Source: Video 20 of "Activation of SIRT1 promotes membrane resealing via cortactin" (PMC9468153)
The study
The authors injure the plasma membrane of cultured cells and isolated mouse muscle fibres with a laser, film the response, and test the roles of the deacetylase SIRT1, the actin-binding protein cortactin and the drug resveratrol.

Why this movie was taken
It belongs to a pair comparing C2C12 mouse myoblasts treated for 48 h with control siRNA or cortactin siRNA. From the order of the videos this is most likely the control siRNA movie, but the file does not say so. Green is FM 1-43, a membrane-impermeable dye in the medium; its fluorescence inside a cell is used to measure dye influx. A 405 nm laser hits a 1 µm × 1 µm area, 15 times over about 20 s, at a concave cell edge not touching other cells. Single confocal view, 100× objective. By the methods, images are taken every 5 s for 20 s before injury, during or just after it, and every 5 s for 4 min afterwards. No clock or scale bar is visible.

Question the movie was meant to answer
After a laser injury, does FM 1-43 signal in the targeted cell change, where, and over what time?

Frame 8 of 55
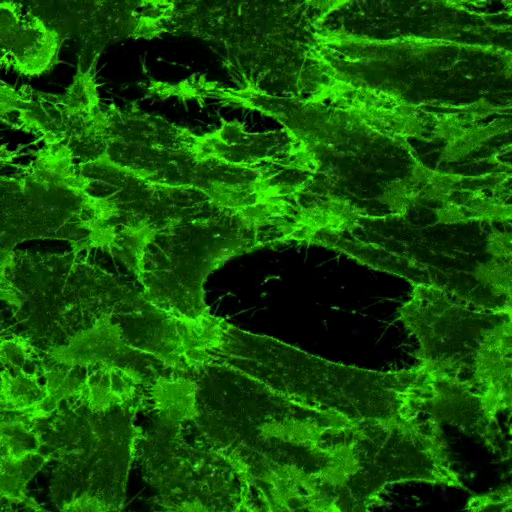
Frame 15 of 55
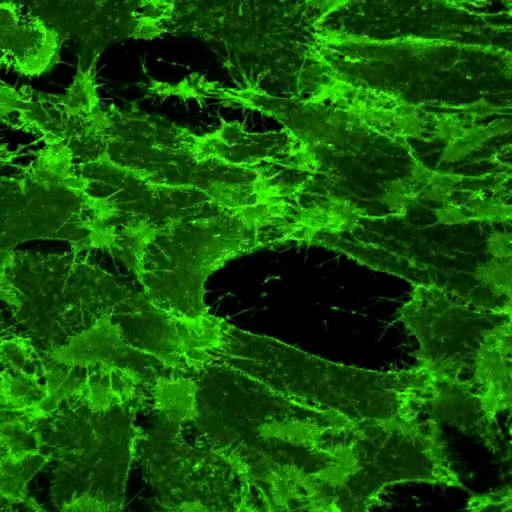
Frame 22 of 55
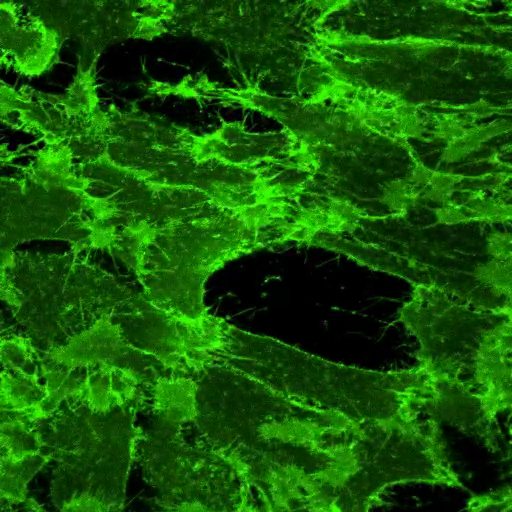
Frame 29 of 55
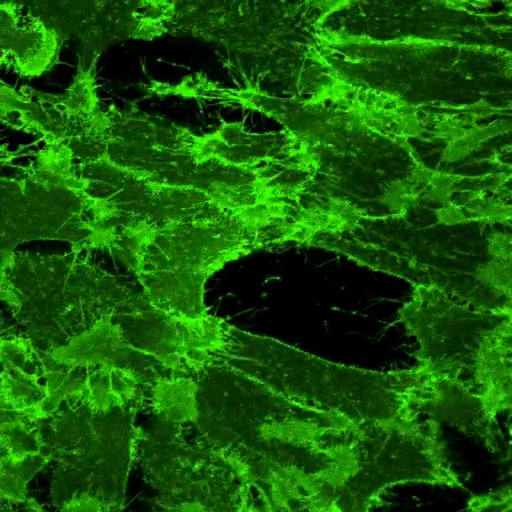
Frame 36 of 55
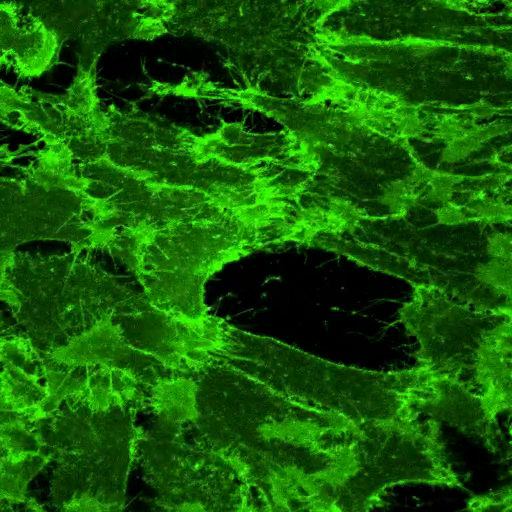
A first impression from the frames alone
The wound-side membrane band changes from scattered grains to a toothed strip to a dense smooth ridge, and keeps growing after fast dye entry ends. Seen: fine streaks and grains lie just inside the edge in frames 7-14. They form a thicker, scalloped strip in frames 24-33 and a compact, nearly continuous ridge in frames 43-55. The ridge occupies only the upper part of the curve, while the lower part of the same cell's free edge stays thin. Established: calcium-triggered vesicle fusion, annexin scaffolds and cortical actin can build membrane at wounds, and FM 1-43 reports lipid regardless of source. Inference: the change of texture suggests staged assembly, with early clustering followed by slow compaction or folding, rather than one quick plug. The slow stage outlasts most of the influx, so it may belong to cortical remodelling more than to closing the hole. Ordinary ruffling, or dye-filled ER trapped beside the edge, could give a similar band.

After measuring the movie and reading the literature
Bright band builds at a myoblast's wounded edge
In one laser-wounded muscle cell, a dye-bright strip builds up along the injured edge and gradually fills in, resembling the membrane patch that the same laboratory described in 2019; separate building stages, or growth that outlasts dye entry, could not be shown.

First, what is missing. Nothing in this movie labels membrane apart from dye that has leaked in, no actin marker is present in this cell, and the band was found in 1 of 4 FM 1-43 movies opened (this one, and 0 of 3 others). Saturation and compression limit those comparisons. What follows is about one control myoblast.

The band is real and sits at the wound. From frame 7 the fastest dye rise lies 8-9 pixels inside the edge, where the paper's Figure 4e marks the laser. The strip rises from 67 to 202 grey levels; two uninjured edges of the gap go 67 to 76 and 104 to 105, and the wounded cell's own lower edge 102 to 128. Drift is 1.5 pixels.

The band's pattern changes more than any of five comparison regions: correlation from frame 8 to 55 is 0.13, against 0.46-0.90. One uninjured edge is the 0.46, so turnover is not unique to the wound. The edge moves out about 3 pixels, but an uninjured stretch moved 1.75.

The staged reading fails. Pattern change is continuous, with no break. The 'smooth ridge' appears as the display saturates: none of the strip is at 240 or above at frame 16, 35% at frame 55. Clipping brightened frames 16-22 can reproduce most of the smoothing; from frames 31-35 a little remains. Band growth does outlast the fastest dye entry by about ten frames, but it reaches 90% at frame 34 while the cytoplasm needs until 45. Its excess over cytoplasm peaks by frame 37, and its largely unsaturated inner flank stays 42-50 above cytoplasm from frame 12. Saturation could hide late brightening in the core.

The likeliest cause (about 50%, inferred) is a patch of gathered, fusing vesicles and folded surface membrane. Organelles stained by dye entering at the hole are a strong rival (about 35%), since other cells show just such an inward-graded mass. Actin involvement was not tested.

The paper plots only whole-cell dye in every FM figure opened (Figures 1, 2, 4, 6, 7, S1, S2). Its fibres in Figure 7 show a bright spot at the wound, and its text recalls earlier vesicle aggregation. That 2019 paper, same lab and near-identical assay, reports vesicles aggregating, fusing and forming a convex patch at C2C12 wounds. Microscopy elsewhere shows membrane compacting into a cap, while one group finds no vesicles in the patch. What remains new is one cell's band-versus-cytoplasm timing: a small addition to a known response.

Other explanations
1) Dye entering at the hole and staining ER/organelles beside it (about 35%). For: fastest rise at the hole; S21 and S1 show an internal mass graded from the wound; flank rises in parallel with cytoplasm. Against: narrow band with a steep step for 4 min.
2) Ordinary ruffling/lamellipodium (about 10%). For: uninjured upper edge shifted 1.75 px and lost pattern (0.46). Against: onset at f7 at the laser point; uninjured edges gain 1-9 grey levels against 135.
3) Drift, focus, bleaching or coding making the band (about 5%): drift 1.5 px; uninjured edges hardly brighten.
Separate questions: saturation as main cause of the final 'smooth' texture about 65%; a distinct late cortical compaction stage under 10%.

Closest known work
Nearest: PMC6594621 (opened by keyword), same lab, C2C12, FM1-43, same microscope and 405 nm 1x1 um injury (5 pulses, here 15). In control cells vesicles under the injured membrane aggregate, fuse and form a large convex patch; SIRT1 inhibition leaves a concave edge. Left as new: only the band-versus-cytoplasm timing in one cell, with saturated signal.
PMC7409186 (opened by keyword): human myotubes; membrane extensions and intracellular membranes compact into a dense cap with annexin A6; mature cap seen as excess material. Differs: EM and annexins.
PMC10831942 (opened by keyword): C2C12 and zebrafish; plug, then slower reconstitution; no vesicle accumulation in the patch, which speaks against the vesicle reading.
PMC8877144, PMC7565960 (abstracts only): annexins/dysferlin at muscle cell wounds.

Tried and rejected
Discrete stages: no break in pattern correlation or peak counts. Codec keyframes as cause of the band: rejected, only frames 1 and 31 sharpen everywhere. Drift or global brightening: uninjured edges nearly flat. Growth outlasting influx to f55: band minus cytoplasm, area and unsaturated flank do not show it. Turnover unique to the band: weakened, an uninjured edge falls to 0.46. Convex bulge in other movies: crossing positions move outward after wounding in S21 (0.7 px, f30-55) and S5 (2.1 px, f8-55), not in S1, but many baselines were undefined and a fixed threshold is confounded by brightening, so not counted. First S1 edge profile failed, redone. Pixel size is not given, so sizes stay in pixels.

